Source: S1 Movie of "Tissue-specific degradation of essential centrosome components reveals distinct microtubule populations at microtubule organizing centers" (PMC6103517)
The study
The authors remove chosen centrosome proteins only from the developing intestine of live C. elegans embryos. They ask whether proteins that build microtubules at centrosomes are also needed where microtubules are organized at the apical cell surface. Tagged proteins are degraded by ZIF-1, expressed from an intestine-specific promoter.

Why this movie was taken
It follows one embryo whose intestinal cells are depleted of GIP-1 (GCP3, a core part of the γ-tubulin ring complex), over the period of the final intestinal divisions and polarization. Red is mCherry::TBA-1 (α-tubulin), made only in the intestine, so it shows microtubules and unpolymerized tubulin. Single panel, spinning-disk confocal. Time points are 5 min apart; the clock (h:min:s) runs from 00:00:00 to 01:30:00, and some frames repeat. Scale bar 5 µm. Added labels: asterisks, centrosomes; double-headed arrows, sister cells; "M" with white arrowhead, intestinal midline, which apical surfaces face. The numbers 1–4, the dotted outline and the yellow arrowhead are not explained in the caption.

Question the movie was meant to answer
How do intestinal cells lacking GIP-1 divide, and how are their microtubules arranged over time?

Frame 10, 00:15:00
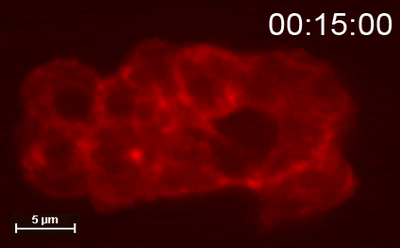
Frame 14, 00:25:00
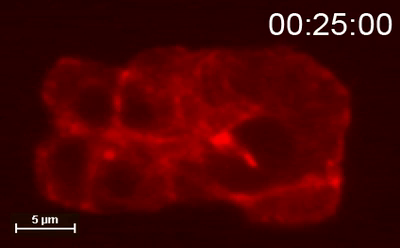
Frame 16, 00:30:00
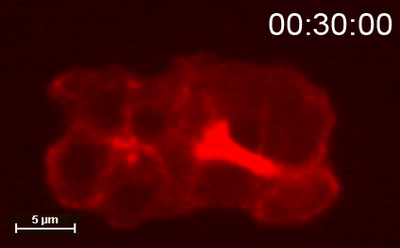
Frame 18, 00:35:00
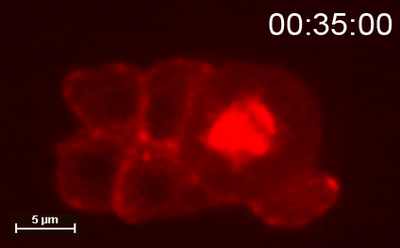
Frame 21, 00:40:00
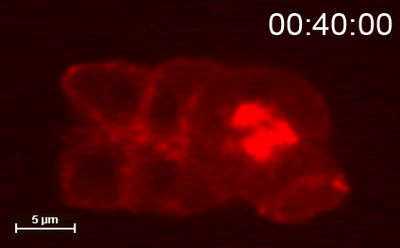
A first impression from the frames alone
A dense microtubule bundle grows into or between nuclear compartments before an ordinary spindle appears, despite intended GIP-1 depletion. Frames: at 25 min a bright wedge sits at the nuclear edge and sends a rod into the dark, tubulin-excluding area, leaving dark lobes on both sides. By 30 min wedge and rod have become one tapering mass about 7 µm long, still flanked by dark pockets. A thin straight line about 4 µm long meets it at a steep angle. Knowledge: prophase microtubules normally radiate from two centrosomes on opposite sides of an intact nucleus. Inference: both centrosomes may be clustered on one side and growing into an envelope fold, microtubules may be polymerizing inside a partly open nucleus, or a bundle may be running between two nuclei. The thin line could be an envelope or membrane between compartments. If microtubules enter along one side before full breakdown, this could be an alternative way to start a spindle when ring complexes are scarce. Only one plane is shown and the signal saturates.

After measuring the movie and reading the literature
Microtubule bundle grows into a lobed nucleus
In one oversized worm gut cell, a dense microtubule bundle appeared within the outline of the nucleus while its larger part still kept tubulin out, and five minutes later it had become a one-sided mass that turned into a spindle; a fold or a double nucleus could explain this, but neither is proven.

Tests that could not be run come first. No control division, centrosome, envelope or DNA marker, or z-series is available, so the cause and the nuclear geometry stay open. The count is one cell with one image before envelope opening. Of the two cells that can be scored before their spindles form, cell 4 is one-sided and cell 2 has poles on opposite sides of its nucleus.

The reader's description holds. At 25 min a bright wedge about 2 µm across sits in a notch at the nuclear edge and sends a narrow rod into the dark area. The same cut is flat at 20 min. At 30 min wedge and rod have become one saturated mass 7.5 µm long, met by a real thin line of about 3.6 µm. A compact spindle and division follow. Only the 25 min image precedes opening: upper-lobe tubulin stays at 62-66 gray until then and reaches 0.86 of cytoplasm at 30 min.

Was a channel already there? The cell stands where four should be, so an abnormal nucleus is expected. A tubulin-positive spot lies inside the nuclear outline at 5 and 10 min, brighter than the interior of other nuclei in this movie. Against this, a ridge between lobes is weak at 10 and 15 min and missing at 5, 20 and 25 min. The lobes' unequal brightness, which I first took as support, is matched by other nuclei and is withdrawn. The signal also fades at 20 min, so the early spot may not be the later rod.

I still infer, at about 50%, a fold or two touching nuclei with prophase microtubules growing along the cleft from poles lying beside it. A bundle over or under the nucleus (25%) and local rupture (20%) remain serious rivals.

The paper cites this movie for binucleate cells and abnormal spindles, shows binucleate cells for AIR-1 depletion, and omits 25 and 30 min from Fig 6A. No figure opened shows the rod. The nearest opened work is the normal zygote, where two touching pronuclei enter one mitosis and envelopes open first near centrosomes.

What remains new is a description of one event. An alternative way to start a spindle without GIP-1 is not shown, and depletion in this embryo is not measured in the movie. Imaging z-series of binucleate cells with and without GIP-1, with envelope, centriole and DNA markers, would decide it.

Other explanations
1. Bundle above or below one intact nucleus, blurred or projected into the displayed plane, about 25%. For: 5 min sampling; most stills in the paper are projections and S1's processing is not stated; the early spots could be the same thing. Against: the rod is sharp (about 0.55 µm) and saturates locally.
2. Polymerization inside a locally ruptured or partly permeable nucleus, about 20%. For: the lobes are joined past the rod tip and the lower lobe reads 73 against 63.5. Against: upper-lobe gray does not rise at 25 min, and the lower lobe read 69-70 already at 5-20 min.
3. Membrane or cell boundary crossing the nucleus, about 5%. Against: absent at 20 min, part of a saturated spindle mass at 30 min.
Thin line at 30 min: envelope remnant or a single bundle, not decidable. Noise or compression does not explain the rod; saturation hides the inside of the 30 min mass.

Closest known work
Nearest by geometry: PMC8956289 (passages opened). In the normal zygote two juxtaposed pronuclei flatten together, envelopes deform and open first near the centrosomes, and membrane remnants persist between chromosome sets. Same: two nuclear compartments entering one mitosis (if cell 4 has two). Different: zygote, unperturbed centrosomes; no dense one-sided bundle in the passages read.
PMC6103517 (opened): same embryo; binucleate cells and abnormal spindles reported, bundle not described.
PMC7544505 (passages opened): persistent lamina gives paired nuclei; different cause.
PMC9129049 (passages opened): normal binucleation in larval intestine.
PMC13380966, PMC11222656 (abstract openings only): loosely related.
Left as new: only the description of a one-sided bundle within the nuclear outline before opening, in one GIP-1-depleted gut cell.

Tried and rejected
Threshold segmentation of lobes failed and was replaced by a saddle test, which gave a weak answer. Unequal lobe brightness as evidence of two compartments: withdrawn, since other nuclei differ as much. The claim that 30 min precedes breakdown: rejected, as pockets reach 0.86 of cytoplasm. Literature searches found no direct precedent for the bundle, but cover only open papers by title and abstract.

